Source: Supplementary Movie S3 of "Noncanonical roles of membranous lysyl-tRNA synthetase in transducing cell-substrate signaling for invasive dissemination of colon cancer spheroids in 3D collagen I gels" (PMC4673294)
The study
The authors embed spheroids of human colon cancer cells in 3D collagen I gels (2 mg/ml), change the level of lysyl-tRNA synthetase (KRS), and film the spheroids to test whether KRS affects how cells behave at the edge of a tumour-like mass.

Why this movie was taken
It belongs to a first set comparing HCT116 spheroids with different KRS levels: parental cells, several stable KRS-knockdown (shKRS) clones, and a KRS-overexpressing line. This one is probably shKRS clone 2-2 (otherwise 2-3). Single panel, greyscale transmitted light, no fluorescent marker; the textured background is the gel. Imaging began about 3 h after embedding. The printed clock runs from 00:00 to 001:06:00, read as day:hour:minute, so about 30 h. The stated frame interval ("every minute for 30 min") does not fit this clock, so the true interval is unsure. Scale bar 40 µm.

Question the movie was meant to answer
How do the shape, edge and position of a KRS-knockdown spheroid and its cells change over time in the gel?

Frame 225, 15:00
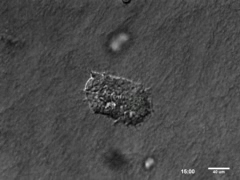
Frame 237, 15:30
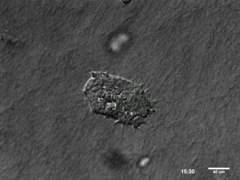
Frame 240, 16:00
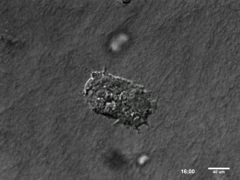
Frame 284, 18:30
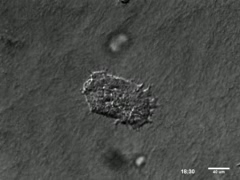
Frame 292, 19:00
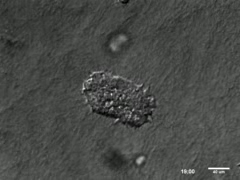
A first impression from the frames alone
A small bright body, possibly a lone cell, wanders and changes shape while the spheroid stays put. The body is nearly stationary and often two-lobed until about 15:00, then shifts sideways by roughly 15 µm by 17:00. It later reverses partly around 22:30-23:30 and moves back by 26:00, often with an oval or elongated outline. The neighbouring dark patch does not follow, which argues against whole-field drift. If it is an HCT116 cell, single knockdown cells may still move, and the missing dissemination would come from cell-cell cohesion and not lost motility. It is out of focus, so debris moving in a fluid pocket remains possible.

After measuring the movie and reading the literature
Stray cell-sized body creeps through collagen gel
Beside one tumour-cell clump that does not disperse, a single out-of-focus, cell-sized body creeps about 20 micrometres through the gel after 15 quiet hours, but nothing shows that it is a living cell, and five comparable stray bodies in two sister knockdown movies moved only 1-7 micrometres.

Nothing in this movie shows whether the small bright body is a living cell: there is no nuclear label, no depth information and no resolved protrusion. The mechanism proposed by the first reader, motile knockdown cells held in the mass by cohesion, would need single-cell tracks of each clone and cadherin blockade. Neither exists here.

The movement itself is real, for 1 body in 1 movie. It stayed within an rms of 3.1 um until about 15:00, apart from a 7.6 um excursion that returned. It then moved 18.9 um between frames 224 and 262, came partly back by 370, and moved 14.9 um again by the end. The dark patch varied by 0.4 um and nearby gel by 0.3-1.4 um. Steps are ordered in time over about an hour, on 57 time points. Brightness hardly changed in the main move, so refocusing does not explain it; weak brightness correlations mean smaller steps may be focal.

The change of shape is not established. The long axis stays at 46 degrees, like another out-of-focus body in the field, which suggests oblique optics. A rotating doublet in the parental movie shows that lobes are not always optical. The spheroid also is not inert, as it enlarges and elongates.

A stray cell is the likeliest source. One clearly visible detached parental cell travelled 18.4 um in about 23 h, a similar amount, though it visibly changed shape. Against this, 0 of 5 isolated bodies in knockdown clones 2-3 and 5-4 moved more than 7 um. Debris carried by gel or fluid at its own depth is not excluded.

Figure 1A identifies the movie as clone 2-2, scored 0/6; the crop and clock hide the body. The paper's two collagen-gel blots disagree about KRS in this clone: strongly reduced in Figure S1A, mildly in 1D. E-cadherin is lost and N-cadherin kept, and the authors favour a defect in cell-matrix adhesion. In the passages read they do not mention stray cells.

Individual HCT116 cells are already known to move on collagen, and single-cell and spheroid readouts are known to disagree after p53 loss. What is left as new is one unidentified moving body. It does not bear on why KRS-knockdown spheroids fail to disperse. Sparse, nucleus-labelled cells of each clone in the same gel would settle it.

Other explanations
(1) Debris or dead cell displaced by local gel or fluid movement at its own depth: about 28%. For: rounded, unresolved, wandering path. Against: hours near rest, then 19 um in about 2 h while nearby in-focus gel moved 0.3-1.2 um; gel at its depth was not measured.
(2) Lateral shift from z movement or refocus in oblique optics: about 12%. For: frame 1-7 shift and weak brightness correlations. Against: brightness constant in the main move; movement not along one axis. Likely source of the constant lobe axis, but not proved: the out-of-focus doublet in S1 does rotate, so lobes are not always optical.
(3) Stage or field drift: excluded.
(4) First reader's mechanism, that knockdown cells keep motility and are held by cohesion: about 5%. Needs single-cell tracks per clone and cadherin blockade; neither exists here. Against: 0 of 5 sister-knockdown bodies moved; E-cadherin, beta-catenin and ZO-1 fall in these clones. For: N-cadherin is kept, so cohesion is not excluded.

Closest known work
Nearest: PMC6358060 (opened, passages). Same: HCT116 spheroids in collagen; single-cell (Boyden) and spheroid readouts disagree. Differs: p53 loss, direct assays with replicates. PMC5342086 (opened, passages): individual HCT116 cells tracked for 15 h on collagen I; movement of single HCT116 cells is ordinary; no KRS change and cells seeded on top. PMC5051642 (opened, passages): Twist1+ mammary cells keep adhesion and can be retained by neighbours; same retention idea, different cells. PMC4673294 (opened): same movie, spheroid scored only. PMC4872792 (opened): erratum. Left as new: only that one unidentified body in one clone 2-2 field moves.

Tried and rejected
Whole-field drift (rejected). Refocus as sole cause of the main move (rejected; small steps not excluded). Shape change as a sign of life (not supported). My earlier statement that 2-2 is a weak knockdown is withdrawn: Fig S1A contradicts Fig 1D. First track dropped a real time point; corrected in a check. Discarded tracks: S1 doublet, upper-right debris and right blur, S4 top cluster, myc-KRS top cell (captured by neighbours or field edge); parental spindle cell (marker slid off by frame 637). The generic tracker gave 12.5 um net for the upper body of this movie; this is a blurred body changing outline early, and is not used as evidence of movement. Spheroid shift of 17.7 um came from a poorer mask; 8.4 um is used. The zero gel shift in S1 may be insensitive and is not relied on.

